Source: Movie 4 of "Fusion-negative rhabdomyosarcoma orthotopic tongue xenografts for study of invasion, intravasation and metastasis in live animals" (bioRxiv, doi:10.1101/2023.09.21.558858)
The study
The authors inject human rhabdomyosarcoma cells (RD line) into the tongue of athymic nude mice and follow them by several methods, including two-photon intravital microscopy of the tongue in living, anaesthetised animals.

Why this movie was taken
It is part of the short time-lapse imaging of tumor cells near vessels, done within about the first week after injection (the exact day is not given for this movie). RD cells stably express cytosolic EGFP (green). Lymphatic vessels are labelled with an Alexa Fluor 594 anti-LYVE-1 antibody injected near the tumor 20 minutes before imaging (red). Single panel; each frame is a maximum-intensity projection of a z-stack (2 µm steps). The printed clock runs from 0:00:00 to 0:10:33 (h:min:s); the interval between stacks is not clearly stated, and some movie frames are repeats. Scale bar 20 µm.

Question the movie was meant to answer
How do the green tumor cells behave over about 10 minutes in tissue containing labelled lymphatic vessels, and does their shape or position relative to the vessels change?

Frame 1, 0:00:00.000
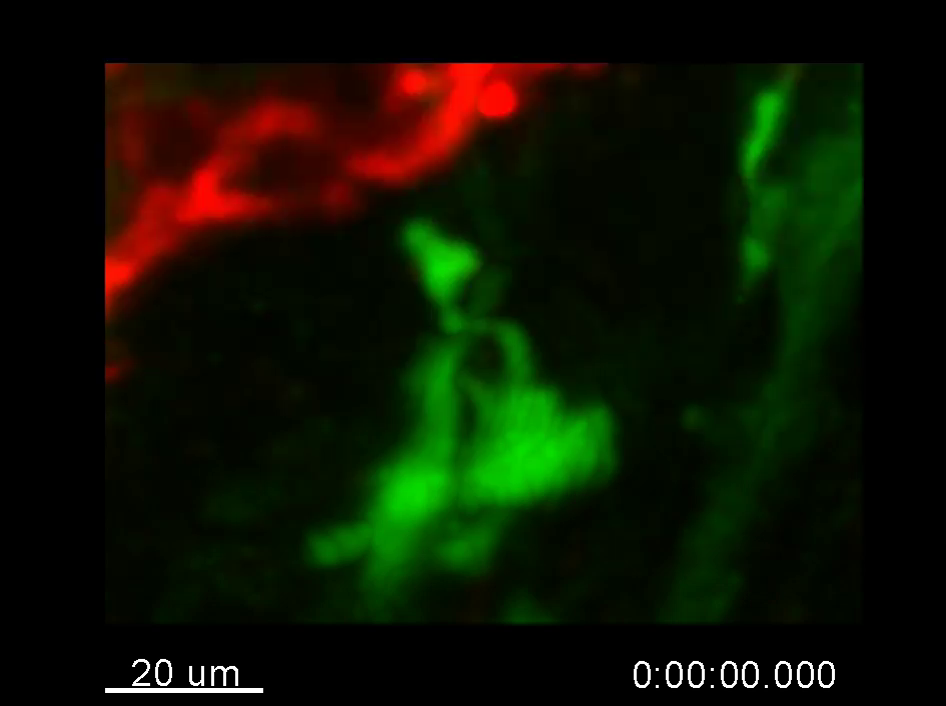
The tumor cells sit in tongue connective tissue and muscle beside a lymphatic vessel, a possible exit route from the graft. Initial lymphatics normally drain interstitial fluid and immune cells through flap-like endothelial junctions with little basement membrane, which may also make them easier for tumor cells to enter than blood vessels. RD cells resemble muscle precursors that fail to finish differentiating, and they can move by actin-driven protrusion and actomyosin contraction. Cytosolic EGFP fills each cell and so reports its shape, but not its actin or adhesions.

At the start, the LYVE-1-positive endothelium forms a branched, looping wall around unlabelled spaces, probably lumen or gaps between branches. Compact, round LYVE-1 bodies beside it could be macrophages, which can also carry this marker. The central tumor cells are already polarised: a wedge-shaped head about 10 µm across points toward the vessel, joined by a thin neck and arching processes to bulkier bodies behind. Whether this is one cell or several touching cells is unclear. The head's tip lies only about 6–8 µm from the endothelium in projection, though depth could add to that gap. The faint elongated band farther away could be muscle autofluorescence or out-of-focus tumor cells. Ten minutes should test whether the head advances, retracts or only changes shape; one frame cannot show migration.

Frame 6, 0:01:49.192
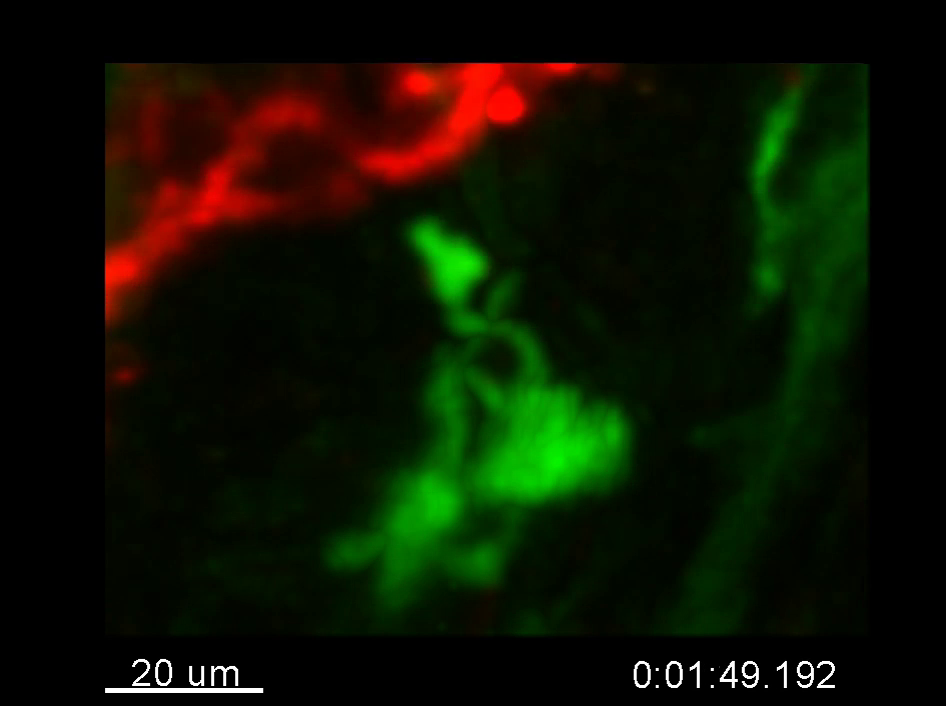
The tumor cells hold their position for these 1.8 minutes: the head still points at the lymphatic and its tip has not measurably closed the gap. The cells shift about 1–2 µm, but the LYVE-1 endothelium, its round neighbour and the distant band move by a similar amount, so the tongue tissue is being displaced and slightly deformed, probably by breathing, pulse or muscle tone. Fast amoeboid crawling, at several µm per minute in other tumors, would have shown; slow adhesion-dependent migration could still hide within this displacement.

The thin connections look different. The neck is thicker and curves continuously into one arch, while the process on the other side has dimmed near its top and now joins by a finer strand. Cytoplasm may be moving between processes as cortical actomyosin tightens or relaxes, but a small depth shift could also reveal different strands. The comb-like edge of the large body is probably motion during scanning, not filopodia.

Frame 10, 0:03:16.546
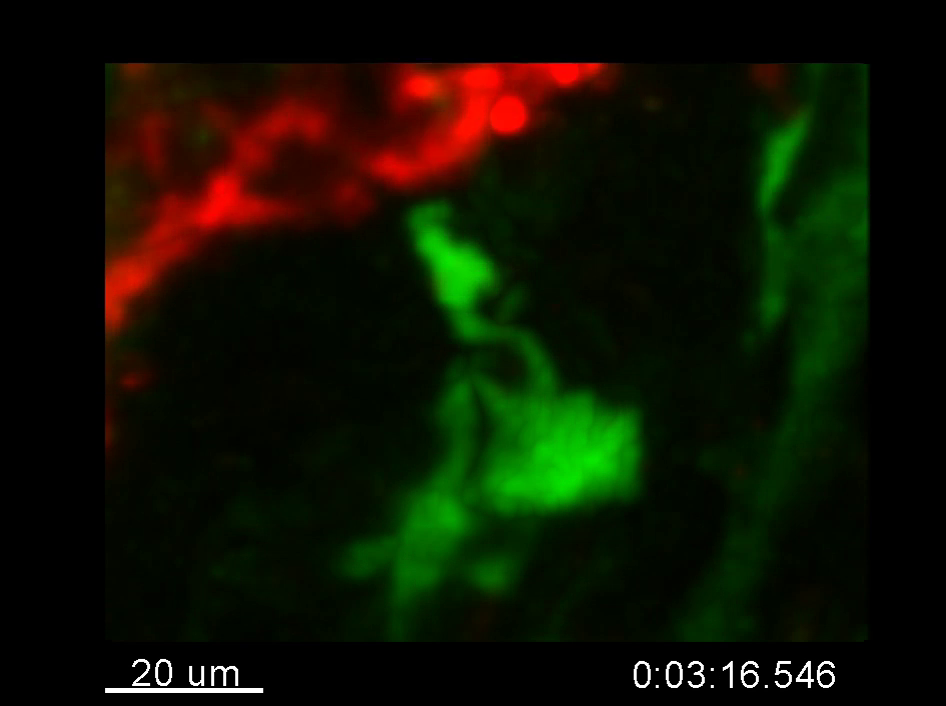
The head of the tumor cell now seems to be pushing a narrow process toward the lymphatic. The broad part of the head moves about 1–1.5 µm away from the vessel's side of the field, together with the LYVE-1 endothelium and its round neighbour. The tip goes the other way, so the head stretches by nearly 3 µm and its projected gap to the endothelium falls from about 6 to 3–4 µm. Sideways tissue drift alone would not do this. A rate near 2 µm/min fits actin-driven protrusion or a pressure-driven bleb, but EGFP cannot distinguish them. The bulky bodies have not followed, so this is extension, not migration, and contact is not shown.

The new tip is only about half as bright as the head, so it is either thin or partly outside the imaged depth. The neck runs smoothly into one arch, while the link to the other process has faded. That process could be a separate cell lying alongside, but it and the lower body are both dimming, so a depth shift may simply hide the link. The same shift could have exposed the tip; persistence will tell.

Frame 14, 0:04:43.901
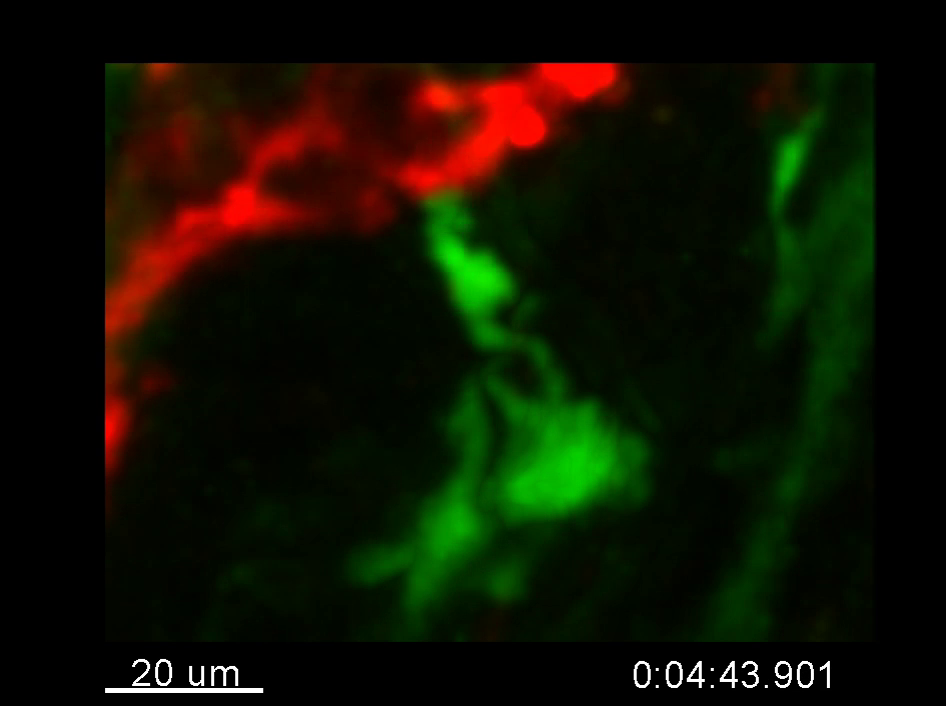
The tumor cell's process persists and lengthens until its tip abuts the LYVE-1 endothelium, with little or no projected gap. The endothelium, its round neighbours and the head's broad part all drift about 2–3 µm the same way, but the tip gains roughly 2.5 µm on that broad part in 1.5 minutes. The head is therefore stretching at nearly 2 µm/min, as before. Some of the gap closes because the endothelium drifts toward the cell.

Steady growth over two intervals fits protrusion, but does not exclude a depth shift. The LYVE-1 signal at the vessel is brightening while the lower tumor body and the distant band keep dimming, so the imaged slab is gradually sampling different tissue, and a slanting process could be exposed bit by bit.

The process is blunt and about 5 µm wide, more like a pseudopod or lobe than a filopodium. Blebs often retract over 1–2 minutes (PMC4632591), which favors actin support if the growth is real, although migrating cells can also stabilise blebs (PMC3989058). The arch behind has thinned, perhaps from tension, cytoplasm moving forward or the same depth change. The bulky body has not advanced, and touching in projection proves neither adhesion nor entry.

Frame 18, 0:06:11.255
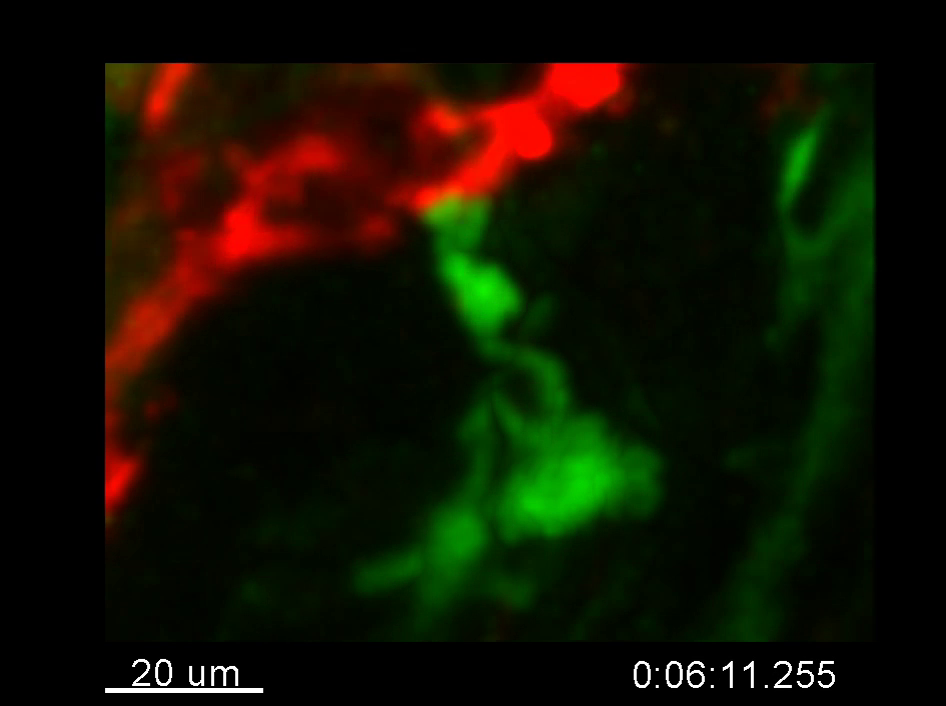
The tumor cell's process keeps extending a little more slowly and is now spreading where it meets the lymphatic. Its end widens from about 5 to 8 µm along the LYVE-1 endothelium, while a narrower waist sets this pad off from the rounder head. The head, endothelium, round neighbour and bulky body all drift roughly 2–3 µm the same way, so the contact holds through tissue movement. The tip barely shifts in the field while the head drifts back, so it gains about 2 µm on the head, near 1.5 µm/min, and now overlaps the edge of the wall.

A protrusion lasting nearly three minutes, then broadening against a surface, fits actin-supported spreading, perhaps with adhesion, better than a brief bleb. However, the new, dimmer side of the pad could be a lobe revealed by a depth shift, because fresh LYVE-1 structure appears behind the vessel in the same interval. Mixed signal at the border shows overlap in projection, not entry.

The arch looks thicker again, so the earlier thinning was probably not sustained tension or forward flow. The bulky body still has not advanced. The altered LYVE-1 loops most likely reflect tissue deformation and focal shift, rather than vessel remodelling.

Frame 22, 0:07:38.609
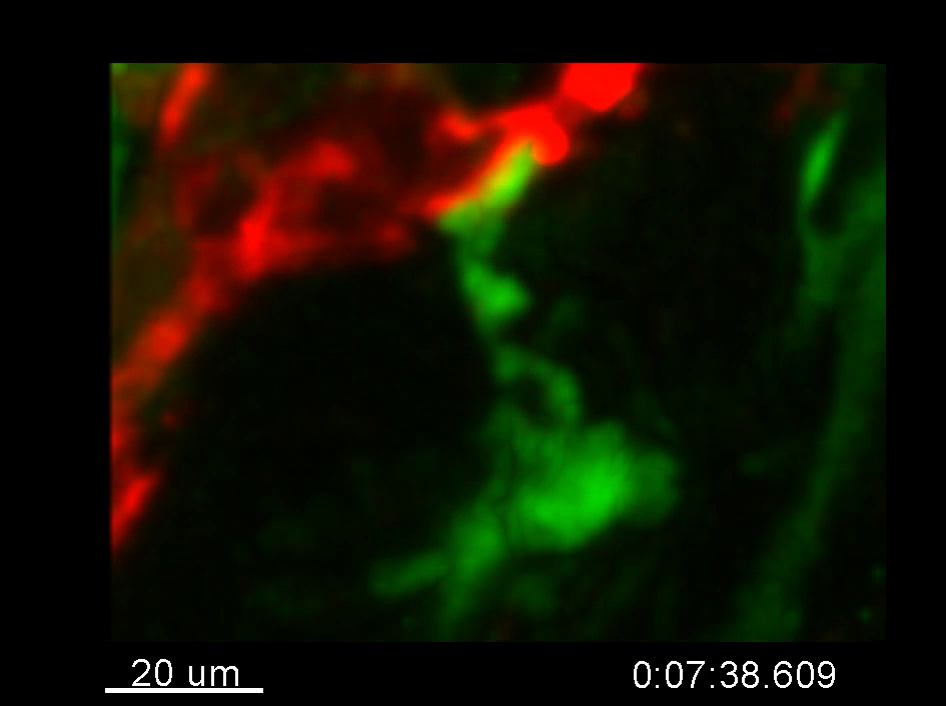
The tumor cell now appears to send a new lobe sideways along the lymphatic, turning from its approach to follow the endothelium. The lobe, about 4 µm wide, runs from the dimmer side of the contact pad up to the round LYVE-1 body. After allowing for about 2 µm of shared tissue drift, its tip gains roughly 8 µm since the previous stack, near 5–6 µm/min and several times faster than the approach.

The rounder head shrinks and the neck behind it fades, while the new lobe is bright. Cytoplasm may be flowing forward, driven by actomyosin contraction, with adhesion or the vessel surface steering the front. But the lobe is about twice as bright as the strand feeding it and meets it at an abrupt edge, so a second cell, or an existing process exposed by the continuing depth shift, remains a serious alternative. The endothelium was already in view here, so a lobe at the wall's own depth should be new; an exposed one would probably lie above or below it.

The lobe lies mainly along the endothelium's tumor-facing edge. There the LYVE-1 band dims by nearly a fifth and draws back slightly, opening a cleft beside the round body, while the wall upstream is unchanged. The lobe may be pressing the endothelium aside, but a projection cannot show that or entry. The bulky body has only drifted.

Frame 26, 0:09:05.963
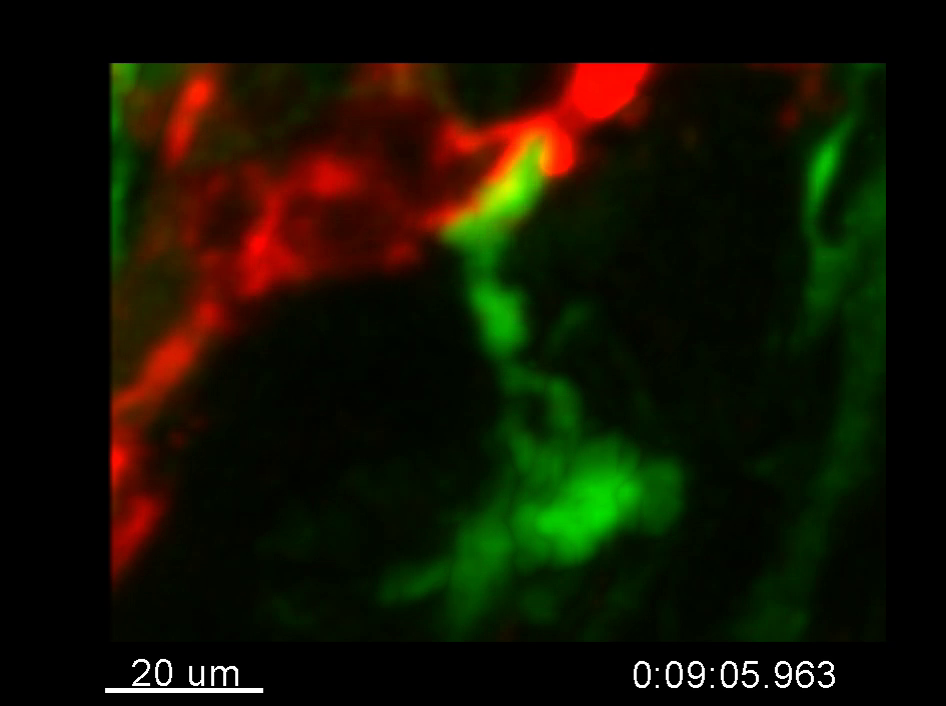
The tumor cell's lobe keeps creeping along the lymphatic, but more slowly, and it is now broadening and filling. The tissue drifts about 1.5 µm; beyond that, the tip gains roughly 2–3 µm (under 2 µm/min) and fits bluntly into the cleft between the endothelium and the round LYVE-1 body. The lobe widens by about 1 µm, and its original contact with the wall moves with the vessel. This persistence favors a supported, probably adherent protrusion, with the round body perhaps obstructing or guiding it.

EGFP signal in the front rises by about 40%, yet the head does not lose any. The head is therefore not supplying this gain, which weakens the earlier idea of cytoplasm flowing forward from it. The lobe may be thickening from another source, or more of it may be entering the imaged depth. The head itself loses its sideways bulge and becomes longer and smoother, aligned with the stalk; tension or cortical contraction could do this.

More tumor signal overlaps LYVE-1, even at the round body's edge, which could be closer apposition or stacking in depth; entry is not shown. The bulky body still has not advanced, so only the front is exploring the vessel.

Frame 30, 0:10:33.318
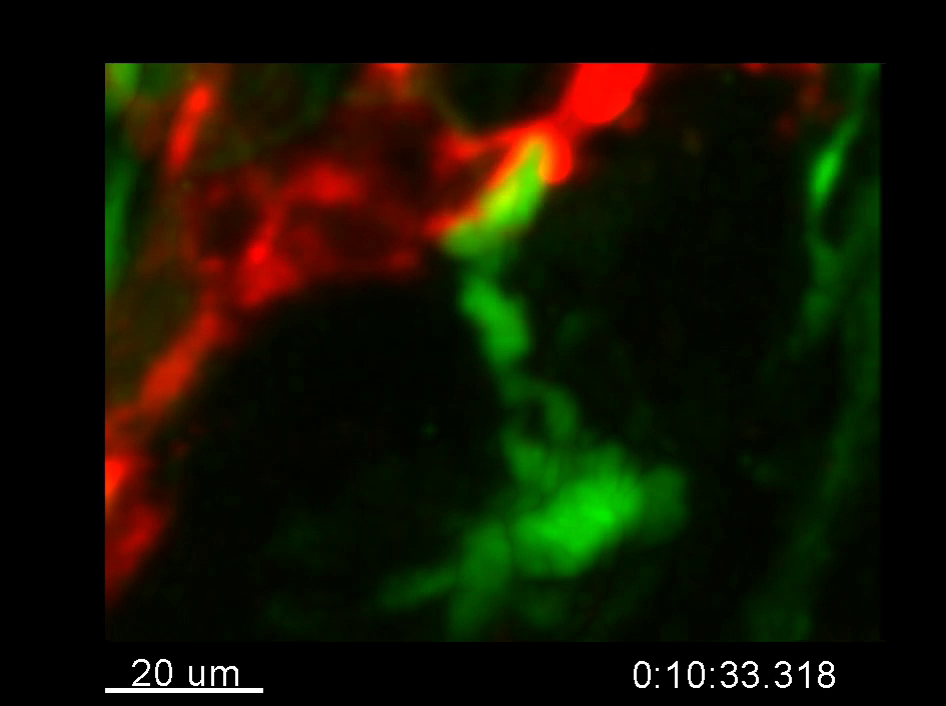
The tumor cell's lobe has stopped advancing and is holding its place along the lymphatic. The tissue drifts about 1 µm, and the tip moves with the LYVE-1 endothelium and stays wedged beside the round body. This stable fit favors an adherent or physically confined front, and the lobe fills out only slightly on the side away from the wall. Its total EGFP signal hardly changes.

The head behind grows longer and broader, covering about a quarter more area, but does not brighten at its peak. The upper stalk dims a little while its thinnest point keeps the same signal. Some cytoplasm could be moving back into the head, but the front shows no matching loss, and a small depth shift could do the same. The faint link means that lobe and head could still be two touching cells.

Over ten minutes the front reached the vessel in projection, turned and aligned with it, while the bulky body only drifted. That suggests exploration and close association, possibly an early step of migration along the vessel. LYVE-1 still overlaps the lobe without a visible breach, so entry remains unproven.

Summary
Lymphatic endothelium in the tongue normally drains fluid and immune cells, and it gives tumor cells a possible exit route. Here, an RD cell's EGFP-filled front reaches a LYVE-1-positive vessel in projection and appears to turn along it. At 0:00 the head lies about 6–8 µm from the wall, and it barely changes by 1:49. From about 3:16 it extends a blunt process at nearly 2 µm/min, which meets the wall by 4:44 and spreads there, still lengthening, by 6:11. By 7:39 a lobe has run about 8 µm along the endothelium to a round LYVE-1 body. It creeps 2–3 µm further and fills by 9:06, then holds until 10:33.

The whole tissue drifts roughly 10 µm over the movie, but the front moves beyond that while the bulky body does not. The imaged depth also shifts: the lower tumor body fades to under half its brightness and new structure appears near the vessel, while the bulky body keeps its brightness, so bleaching is not the reason. Growth lasting minutes fits actin-supported protrusion with adhesion, but neither is labelled, and it remains unclear whether lobe, head and bodies are one cell.

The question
The movie answers this partly. In projection, tumor cell shape and the front's position relative to the lymphatic clearly change. The front is separate at 0:00, nearer at 3:16, touching and broadened at 6:11, and aligned along the vessel at 7:39 and 10:33. Sideways drift cannot explain this, because the lobe moves relative to both the endothelium and the round LYVE-1 body. A depth shift could have exposed part of it, most seriously the bright lobe that appears between two stacks about 1.5 minutes apart. The bulky body shows no net advance, so whole-cell migration is not shown. Maximum projections cannot distinguish true contact, crawling on the wall and entry from stacking in depth. One event without controls cannot show attraction to lymphatics.

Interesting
1. The front turns at the wall and stalls beside the round LYVE-1 body, while the LYVE-1 band along the lobe dims and a cleft opens. The endothelium may guide the front or be pushed aside, and the body, perhaps a macrophage, may obstruct it. Confidence in the turn is moderate, in the cause low. Single z-slices and longer 3D imaging, with macrophage markers and integrin blockade, would test this.

2. The front gains EGFP signal after 7:39 without the head losing any, and the lobe is about twice as bright as the strand joining them. It may be a second cell, or a process coming into the imaged depth, rather than cytoplasm pumped from the head. Confidence in the mismatch is moderate. Membrane and nuclear labels in mosaic colours, with summed rather than maximum projections, would separate these.

3. The arch encloses a small unlabelled space throughout, narrower by the end. The cell could be wrapping a fibre or capillary, or strands could merely cross in projection. Confidence is low. Individual z-slices, collagen second-harmonic imaging and intravenous dextran would show what it encloses.

